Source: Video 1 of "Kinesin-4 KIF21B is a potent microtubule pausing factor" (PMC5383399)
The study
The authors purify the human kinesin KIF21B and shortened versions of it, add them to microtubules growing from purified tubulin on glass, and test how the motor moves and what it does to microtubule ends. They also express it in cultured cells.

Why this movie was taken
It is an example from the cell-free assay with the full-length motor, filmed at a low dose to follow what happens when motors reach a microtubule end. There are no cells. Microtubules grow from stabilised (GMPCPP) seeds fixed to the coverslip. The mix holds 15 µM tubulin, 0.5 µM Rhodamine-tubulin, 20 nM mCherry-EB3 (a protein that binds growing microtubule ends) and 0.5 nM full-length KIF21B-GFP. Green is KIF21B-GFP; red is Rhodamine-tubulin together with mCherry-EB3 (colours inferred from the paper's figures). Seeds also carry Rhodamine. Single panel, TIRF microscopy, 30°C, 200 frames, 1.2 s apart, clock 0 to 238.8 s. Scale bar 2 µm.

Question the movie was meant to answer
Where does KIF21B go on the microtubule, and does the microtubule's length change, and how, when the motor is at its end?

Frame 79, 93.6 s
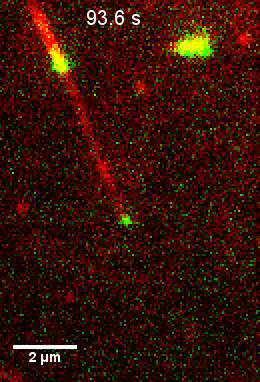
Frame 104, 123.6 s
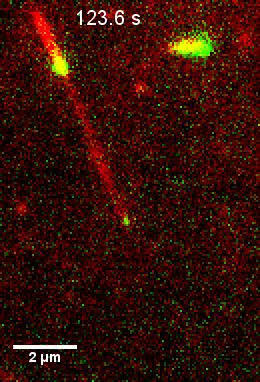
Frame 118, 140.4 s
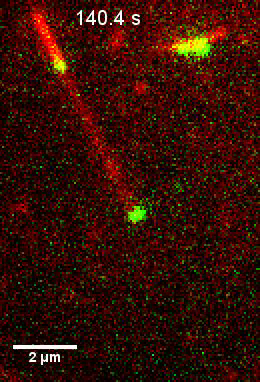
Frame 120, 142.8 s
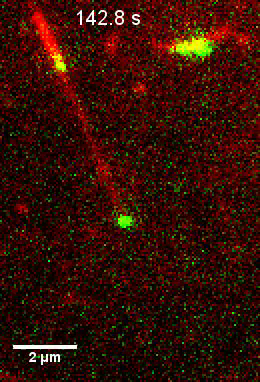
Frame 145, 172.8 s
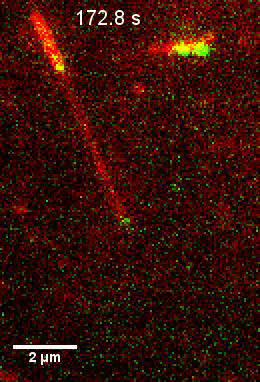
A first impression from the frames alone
Pause of about 170 s with no clear EB3 cap and no net exchange at the end. Seen: the length stays static to about 0.1 µm with no lasting EB3/tubulin enrichment at the tip, while a neighbouring end in the same mix grows at about 3 µm/min and collapses. Established: an uncapped GDP end should shrink or be rescued into EB3-marked growth, and a long static state is unusual. Inference: the end is probably in a third, sealed state that blocks both addition and loss. This is more specific than simple growth inhibition.

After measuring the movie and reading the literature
Motor-stalled microtubule end still flickers
One shrinking microtubule stopped when a motor reached its end and stayed the same average length for minutes, but its tip flashed seven times in the shared tubulin/EB3 colour, so it does not look sealed, and the paper already reports this pause and proposes a similar picture.

What cannot be tested comes first. Tubulin and EB3 share one red colour, there is one such event, and no matched movie lacks the motor. Cause and mechanism are therefore inferred.

A shrinking microtubule normally continues back toward its seed. Here, in one of one event, shrinkage stops just as KIF21B-GFP reaches the end near frame 55. For the remaining 173 s the motor spot was found in 141 of 144 frames and strayed at most 0.12 µm along the axis. In most frames the end lacks a bright red cap. The long pause is real.

The proposed meaning, an end sealed against gain and loss, is not supported. Tip red flares in seven runs, 16 of 144 frames, between frames 102 and 167. The same rise occurred in 4 isolated frames of 1,440 on lattice behind the tip and 6 of 47,952 on empty background. The count changes little with threshold. In 13 of 16 flare frames the tip outshines all nearby lattice, and 11 of 16 occur while the motor spot is steady sideways. The flares do not follow GFP brightness. Something red comes and goes at the tip, either EB3, tubulin or both.

Some results go the other way. None of the first 44 paused frames flares, so a temporary seal there is not excluded, although with seven runs this could be chance (p about 0.08). Signal further beyond the motor was barely above noise, so I claim no long outgrowths. In the published longer kymograph, GFP nearly vanishes for about 55 s without shrinkage; bleached motors could explain that, but it weakens the case that visible motor is needed.

The source paper already contains most of this. Figure 3-supplement 2 shows the same event lasting about 470 s by my reading, with fine spikes on the paused edge, and shrinkage then regrowth after GFP is finally lost. The text defines pauses by EB3 loss, warns of hidden short episodes, and calls this its single example on a shrinking end. Figure 4 and its supplement show excursions and curling beyond stalled motors, as does Video 2. The Figure 7 model has some protofilaments blocked both ways while others fluctuate, which fits the flares better than a seal.

The neighbouring end does grow at 2.4-3.8 µm/min and collapse, but it also carries motor. T-cell work confirms KIF21B pauses, and CLASP fragments give pauses retaining some EB3.

What is left as new is a count of tip flashes on one microtubule. Two separate colours on many such ends are needed.

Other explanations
1. Sealed third state with no addition or loss (about 7% for the whole pause). For: fixed mean length, 0 flashes in 44 early frames, and no shrinkage during the GFP-dim stretch. Against: 7 later flash runs, against 4 isolated frames of 1,440 on lattice and 6 of 47,952 on background; shrinkage after GFP loss.
2. EB3 alone binding transiently to an otherwise frozen, open end (about 12%). For: the extra signal sits almost on the GFP. Against: fine outward spikes in the published kymograph. One red channel cannot separate them.
3. Flashes caused only by tip motion in TIRF, axial jitter, bleed-through or noise (about 4%). For: late swinging; 3 of 16 flash frames do not outshine nearby lattice. Against: 11 of 16 flash frames have a steady GFP, and lattice 0.4 µm behind shows the rise in 1 of 144 frames. Height change confined to the last 0.3 µm was not testable.
4. Pause not due to the motor: spontaneous or surface sticking (about 2%). For: one event only, no matched motor-free movie. Against: coincidence with arrival, late swinging, shrinkage after GFP loss, no comparable pause in the control kymographs shown.

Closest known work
Nearest: PMC5383399 (source, opened): same event, same EB3 loss, same blocked-protofilament idea. Left as new: only the count and timing of tip flashes in this one event. PMC7817182 (opened, passages): KIF21B-GFP pauses EB3-marked ends in T cells, then catastrophe or regrowth when the motor leaves; in cells, on growing ends. PMC6035287 (opened, passages): CLASP2 TOG2-S pauses of up to about 60 s keep weak EB3; different protein. PMC9451533 (opened, passages): KLP-12 motor represses polymerisation and bends tubulin; no paused-end exchange in those passages. Eribulin (Doodhi 2016): known only through the source's discussion, not opened.

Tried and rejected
Long outgrowths beyond the motor: not separable from noise, not claimed. Bleed-through, background landings, lattice fluctuation and axial jitter as the whole cause of the flashes: tested, rejected. My earlier statement that the lattice never flashes was too strong: 4 isolated frames of 1,440 do. Repeated frames: none. Delayed onset: unproven. Red-edge fits as evidence of growth: dropped as unstable. The comparison with growing-end brightness used a maximising search and is not relied on.

